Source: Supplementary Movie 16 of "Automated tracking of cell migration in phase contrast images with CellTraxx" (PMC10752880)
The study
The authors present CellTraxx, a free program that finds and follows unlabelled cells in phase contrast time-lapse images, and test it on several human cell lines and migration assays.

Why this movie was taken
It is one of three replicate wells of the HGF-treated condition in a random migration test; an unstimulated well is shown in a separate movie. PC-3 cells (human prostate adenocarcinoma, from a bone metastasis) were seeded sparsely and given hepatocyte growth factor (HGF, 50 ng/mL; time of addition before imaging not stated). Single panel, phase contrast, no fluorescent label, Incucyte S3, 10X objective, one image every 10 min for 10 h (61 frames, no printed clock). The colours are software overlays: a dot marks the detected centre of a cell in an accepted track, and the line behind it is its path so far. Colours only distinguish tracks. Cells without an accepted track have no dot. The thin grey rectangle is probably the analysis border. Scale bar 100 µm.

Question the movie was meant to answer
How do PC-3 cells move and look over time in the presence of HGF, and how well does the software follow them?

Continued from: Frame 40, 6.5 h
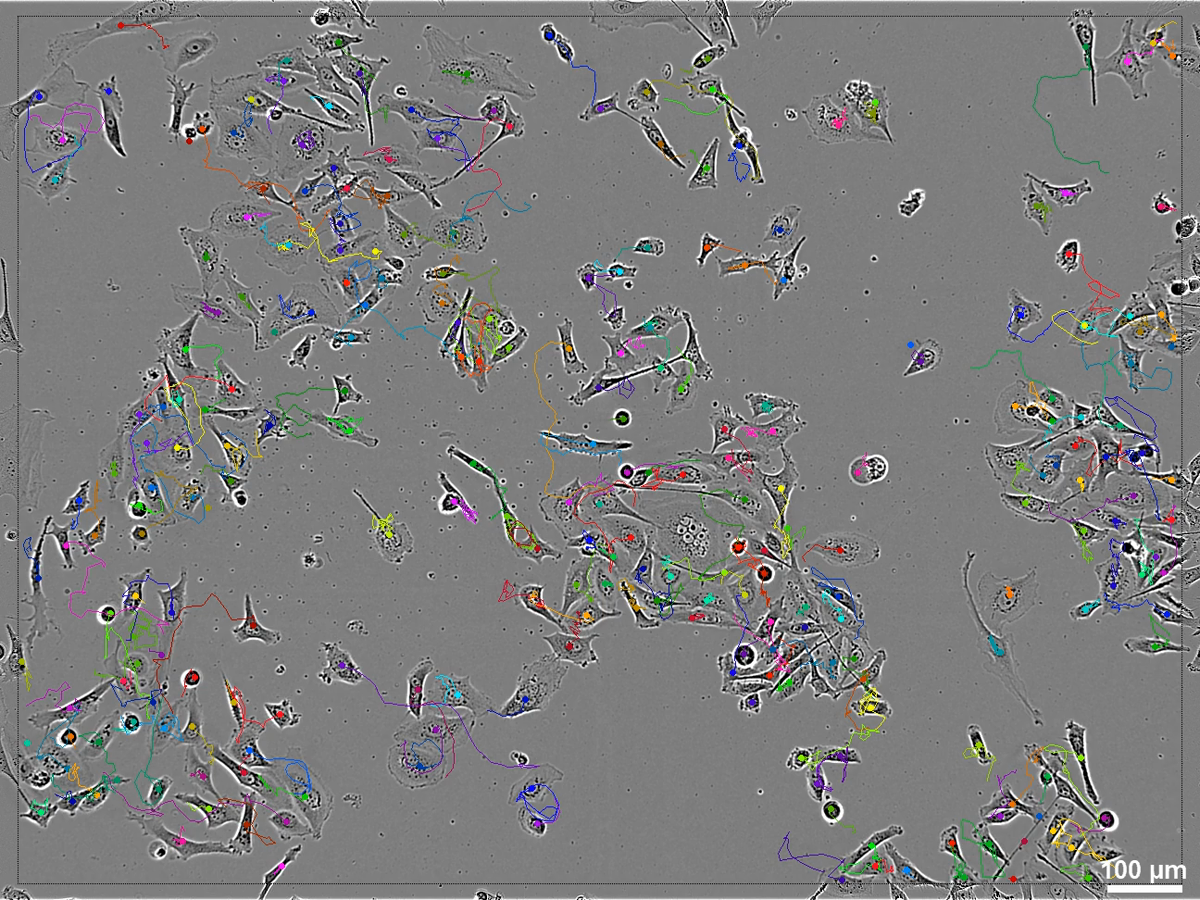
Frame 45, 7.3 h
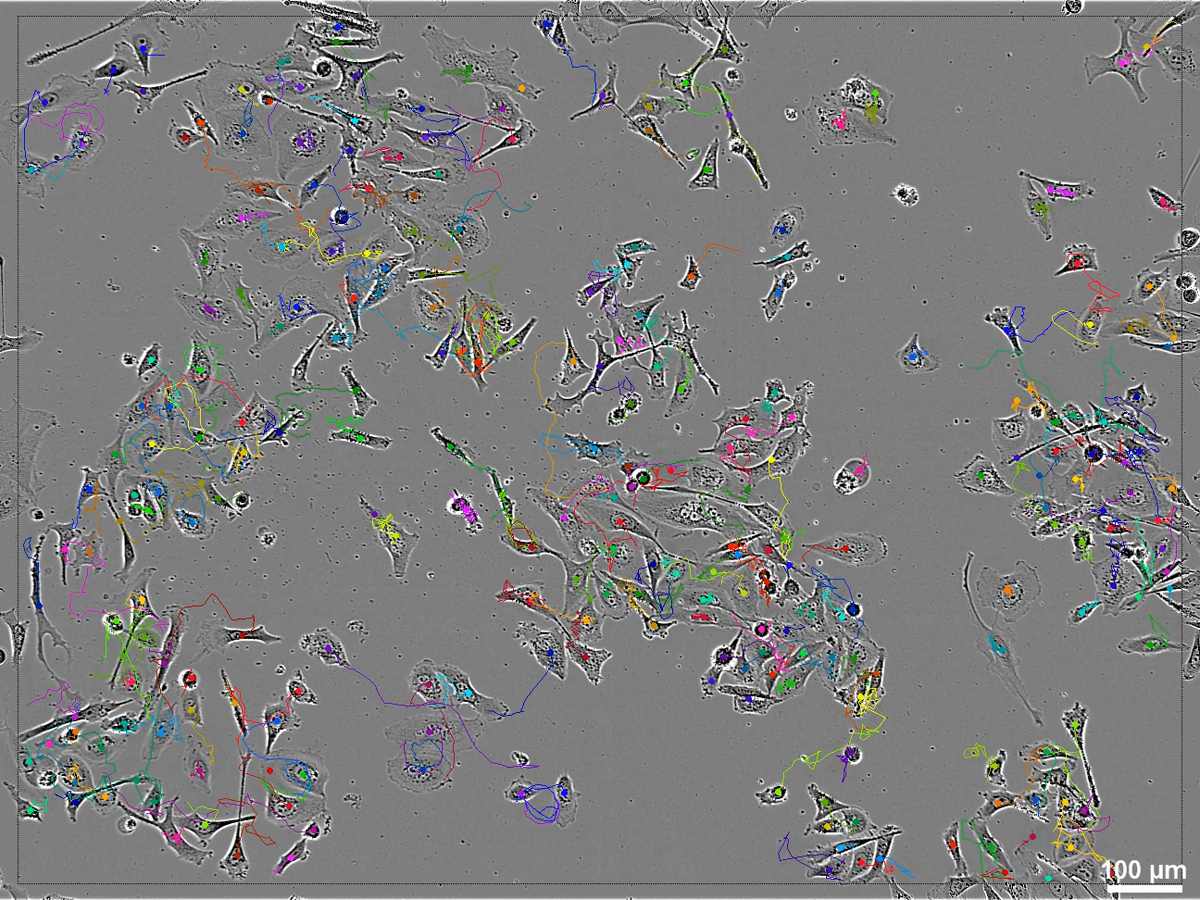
Several suspected mitoses now complete, with daughters rejoining the crawling population. The short spindle that rounded above the central island by 6.2 h is a pair by 7.0 h, confirming mitosis at roughly 50 min. A rounded cell inside the island's right side also becomes a pair by 7.0 h. Below the island, another divides at about 6.8 h, and its daughters spread by 7.3 h as they rebuild adhesions. By contrast, the large cell at the island's lower edge, round since 5.8 h, turns lobed at 7.0 h without clearly separating and is compact again by 7.2–7.3 h, so its cytokinesis may be failing. In the right-hand island, an elongated cell rounds between 6.8 and 7.0 h and stays round, probably entering mitosis.

Above and to the right of the central island, a chain of small cells separates into individuals, consistent with HGF-driven scattering though not proof of it. Inside the island, a giant cell narrows into an elongated form, probably through contraction or crowding. An isolated, long, thin cell to the right barely moves, its ends apparently still anchored. The non-spreading body is unchanged, its smooth, bleb-like lobe still attached to granular contents, as expected of a dying cell.

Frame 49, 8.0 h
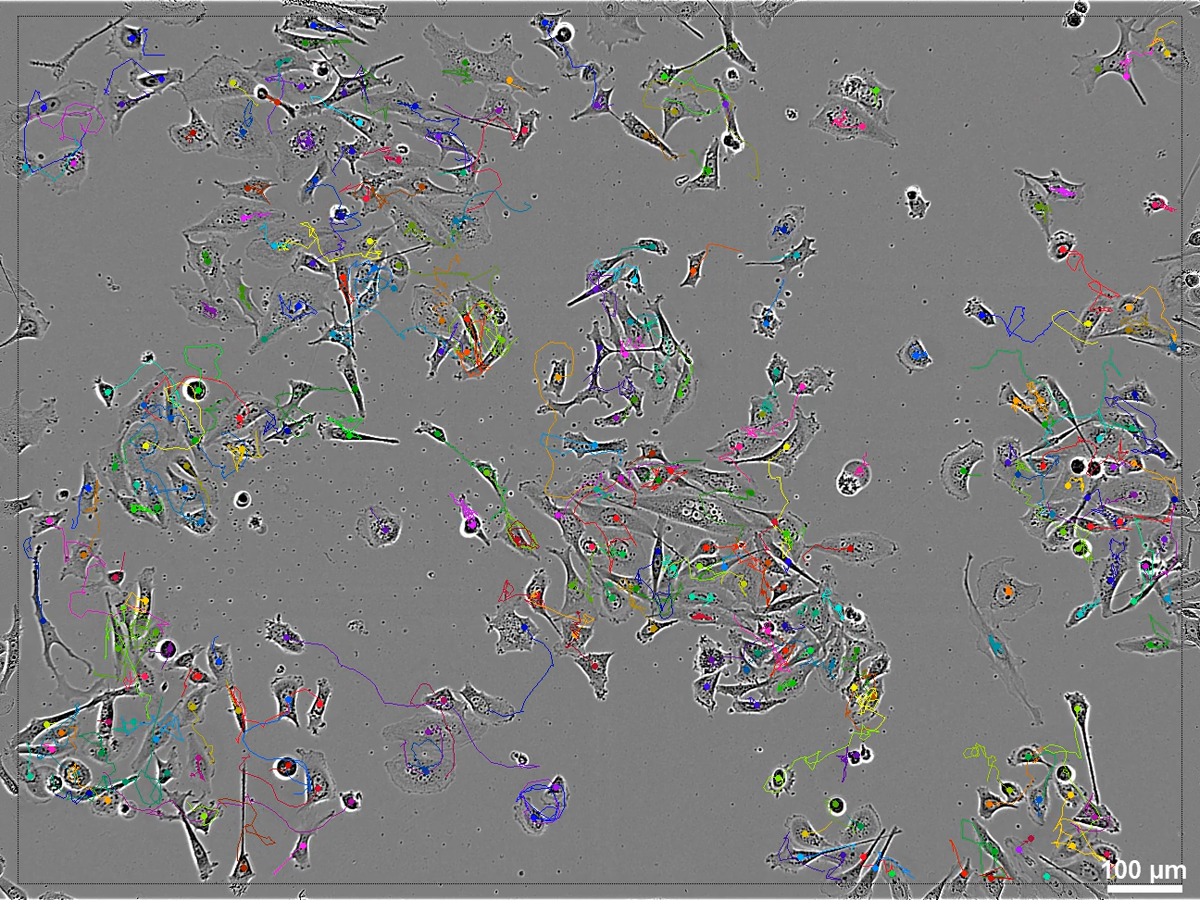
Delayed and normal mitoses are resolving, and fresh cells are rounding while others let go of their attachments. In the right-hand island, the cell that rounded by 7.0 h becomes a pair by 7.8 h, confirming mitosis. At the central island's upper edge, a rounded pair, probably from the cell that rounded at 5.7 h, flattens by 7.8–8.0 h; if so, that division was slow but not arrested. At its lower edge, the large cell that had turned lobed at 7.0 h is round again at 7.5–7.8 h and begins flattening as one body at 8.0 h, which fits failed cytokinesis. A spread cell in the left island rounds by 7.7 h and stays round, probably entering mitosis.

Above the central island, a branched cell withdraws its long lower arm by 7.7 h, probably as adhesions yield to myosin tension. Left of that island, an isolated tailed cell rounds into a flat disc with little travel, as if losing its polarity. Below the island, by contrast, two small cells, probably sisters, circle each other through about a third of a turn while staying some 55 µm apart, each at about 1 µm/min: polarity persists, yet neither leaves. Beside the right-hand island another cell broadens into a crescent, probably through one dominant lamellipodium.

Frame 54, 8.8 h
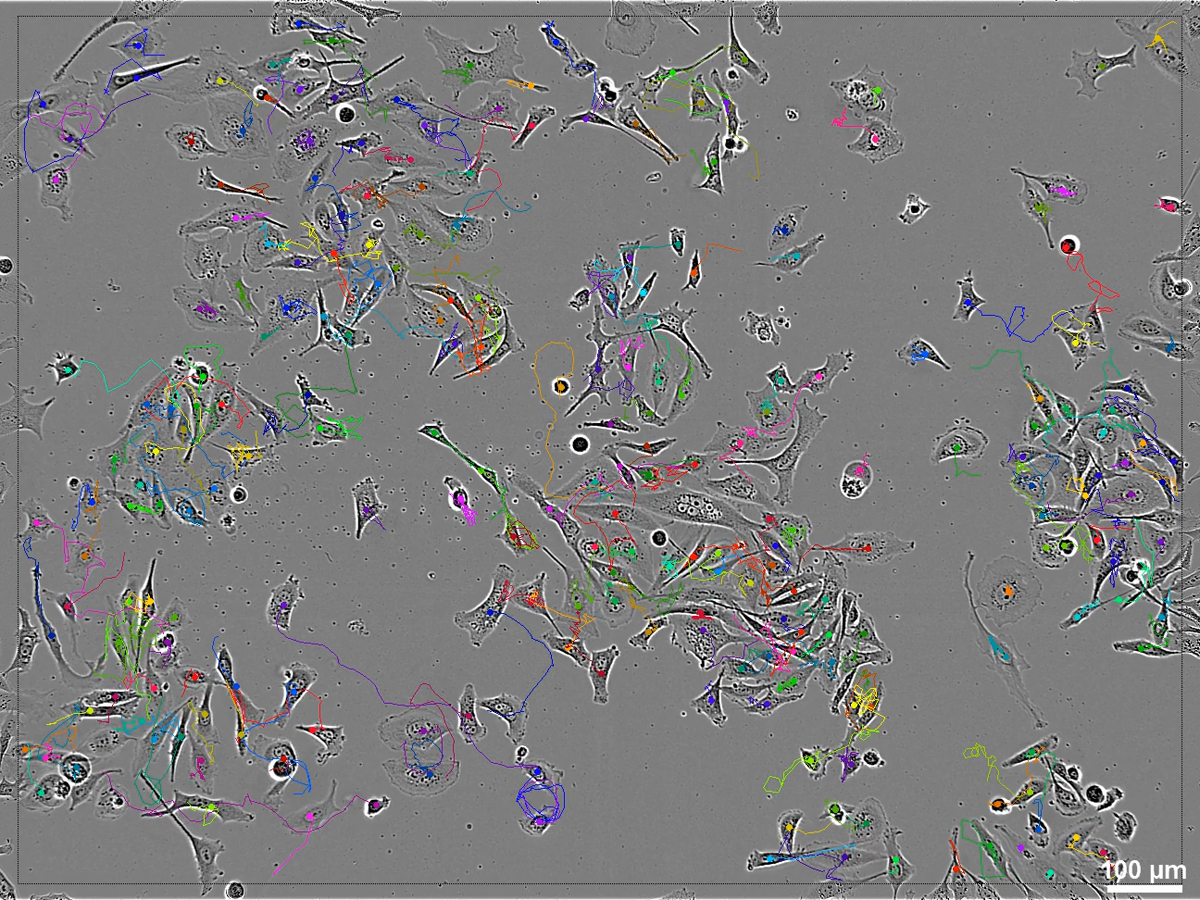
A new wave of rounding is taking cells out of migration while earlier daughters return to it. Around the central island, three cells round up by 8.3–8.5 h and remain undivided: a solitary cell above its left side, an elongated one at the upper edge and one inside it. All are probably entering mitosis, when adhesions disassemble and cortical myosin tension rises. In the right-hand island, the pair seen by 7.8 h is flattening and no longer round by 8.7 h. The left island's rounded cell is still not clearly divided after more than an hour, so its division may be slow.

At lower right, a long-tailed cell loses its stretched form between 8.2 and 8.3 h, and a round body appears near its base, suggesting abrupt detachment and possibly mitotic rounding. Meanwhile, the disc-like cell left of the central island grows angular and spiky, so its loss of polarity was reversible. The crescent cell beside the right-hand island turns its broad edge, probably as its dominant lamellipodium reorients.

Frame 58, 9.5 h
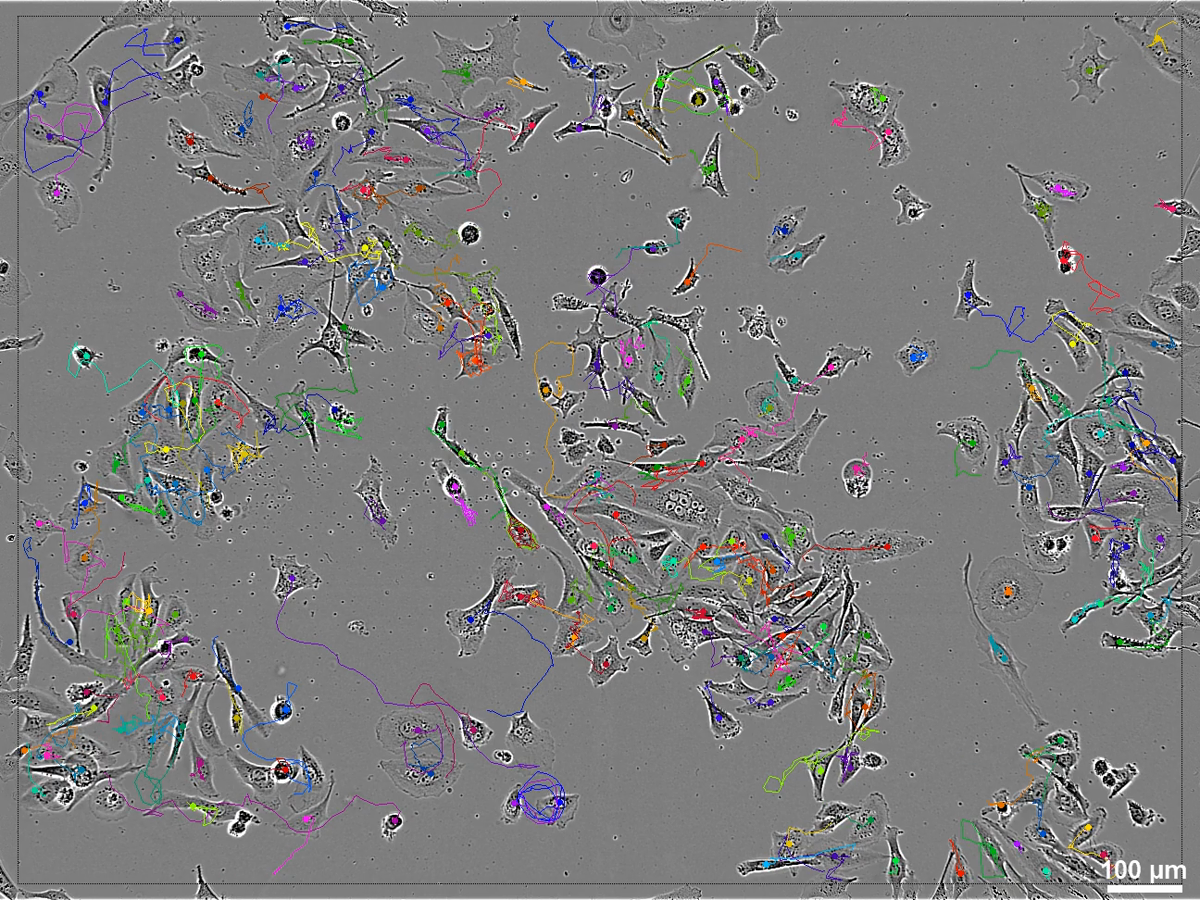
The wave of rounding now resolves into division, confirming that most of these cells had paused migration for mitosis. The solitary rounded cell above the central island's left side becomes a pair by 9.0 h, and its daughters are already reshaping by 9.5 h. One continuous track identifies it as the cell that left that island in the first hour, so a migrating cell stopped to divide. The one inside the island is also a pair by 9.0 h, with elongated daughters by 9.3 h, and the one at its upper edge divides by about 9.2 h. In the right-hand island, a rounded cell cleaves between 9.0 and 9.2 h; above that island, a solitary rounded cell looks two-lobed by 9.3 h.

At lower right, a large rounded cell gives way to about three small bodies by 9.2 h, possibly a multipolar division, although a neighbour could contribute. The left island's slow cell is no longer round, but its daughter number is unclear.

Others round up in turn, beside the upper island by 9.2 h and above the central island by 9.3 h, probably entering mitosis. The long, thin cell stays anchored, so motility under HGF remains uneven.

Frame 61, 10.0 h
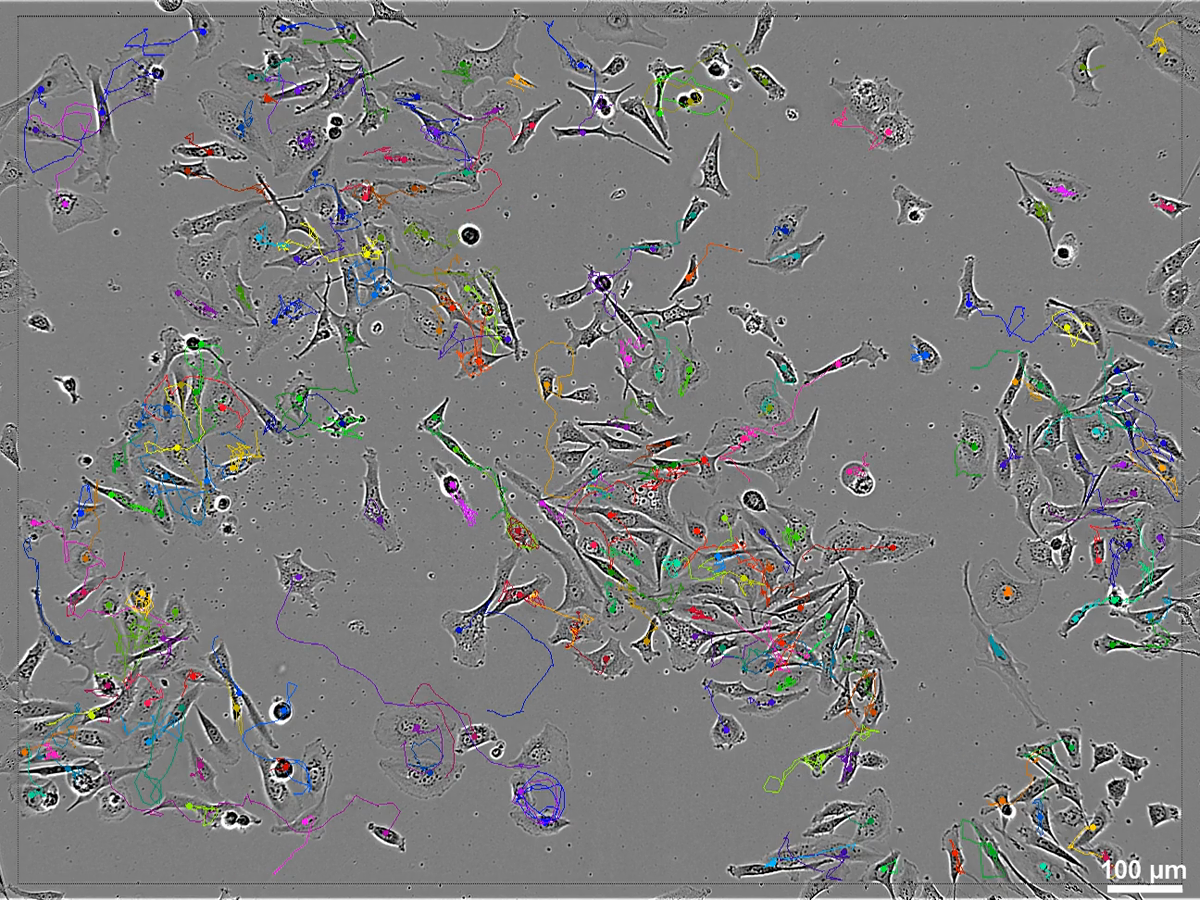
The population ends the movie still dividing, respreading and crawling, so movement keeps being interrupted by mitosis. Rounded cells in the upper island and in the chain to its right become pairs by 9.8 h. At lower right, the small rounded bodies become angular and spread by 9.8–10.0 h, so these probable daughters survive and rebuild adhesions. A flat cell in the central island rounds within the last 10 min, and two cells round since 9.2–9.3 h remain undivided. The solitary cell above the right-hand island that looked two-lobed at 9.3 h is one compact round body from 9.7 h, leaving that division uncertain.

Below the central island, the two small cells are still circling each other after about one and a half turns in four hours. Beside the right-hand island, the crescent cell broadens and meets its neighbours. Above the central island, a compact cell stretches to about 110 µm, its leading end probably advancing faster than its rear releases.

After 10 h with HGF, cells are motile but incompletely scattered; HGF's contribution needs the unstimulated well.

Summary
PC-3 cells crawl by pairing lamellipodial protrusion with adhesion and myosin-driven retraction of the rear. HGF, through MET, is known to promote this in other epithelial and carcinoma cells, although PC-3 cells already carry active MET without added HGF [PMC3418572]. At 0.0 h many cells were compact and grouped in islands. By 3.3 h many had become spindles or tailed cells, a shift that HGF or continued spreading after seeding could explain. Shape stayed reversible: cells withdrew long tails at 2.7, 4.8 and 5.7 h, and a disc-like cell at 8.0 h was spiky again by 8.8 h.

Cells left islands but also rejoined them, and a bridge between two islands at 5.7 h had parted by 6.5 h. Mitosis repeatedly interrupted crawling. Cells rounded, many clear cases became pairs after about 40–50 min and slower ones after 60–80 min or more, and daughters respread, some within half an hour. Division also went wrong: one giant cell gave at least three cells (2.5–3.3 h), and two cells turned lobed but flattened as one body (4.7–5.5 h and 7.0–8.0 h), as if cytokinesis failed. Some cells barely travelled. At 10.0 h the islands were looser inside and more elongated, but still present.

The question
The movie shows that HGF-treated cells move, elongate, divide and scatter incompletely (0.0, 3.3 and 10.0 h). Motility ranges from nearly anchored cells to tracks about 500 µm long, whose ends lie no more than about 230 µm apart. The cause needs the unstimulated well, which the paper shows in a separate movie. Measured the same way, its cells also crawl, but more slowly: median track speed is 0.41 against 0.58 µm/min here, and median displacement in 1 h is 9 against 17 µm. Straightness is similar (0.30 against 0.32). HGF therefore appears to raise speed rather than directional persistence, but this compares one well with one well and relies on software tracks.

CellTraxx follows many compact, separated cells plausibly. However, some dots lie on empty substrate at 0.0 h, and several broad cells lack dots for long periods; the giant cell in the central island has none after about 2.8 h. A probably dying, non-migrating body remains tracked at 10.0 h, its dot placed on the bleb. Divisions and crowding make identity uncertain, and accuracy needs manual tracks.

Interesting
1. Below the central island, two small cells, probably sisters from a division completed by 4.2 h, circle each other. From 5.8 to 10.0 h they make about one and a half turns, roughly 130° per hour, each about 26 µm from the shared centre and moving at about 1.1 µm/min. Mutual contact may keep each cell's polarity turned along its partner, so motility is high while net travel is near zero. The motion is certain, the cause is not. Label nuclei and membranes, then compare isolated and paired cells on micropatterns.

2. The giant cell in the central island contains several large round inclusions from 0.0 h onward. They could be vacuoles, perhaps from macropinocytosis, or multiple nuclei. I am confident the inclusions exist, but not what they are. Test with DNA dye and fluorescent dextran, with and without a MET inhibitor.

3. The giant cell below that island rounds at 1.5 h, splits by 2.5 h, and at least three spreading cells occupy its place by 3.3 h, while its one neighbour stays round and separate. Multipolar division could produce motile, aneuploid progeny; in other cancer lines, cells that fail cytokinesis often divide this way later [PMC6721694]. Confidence is fairly high for three products, lower for the mechanism. Image histone and tubulin reporters, then follow the daughters and count their chromosomes.

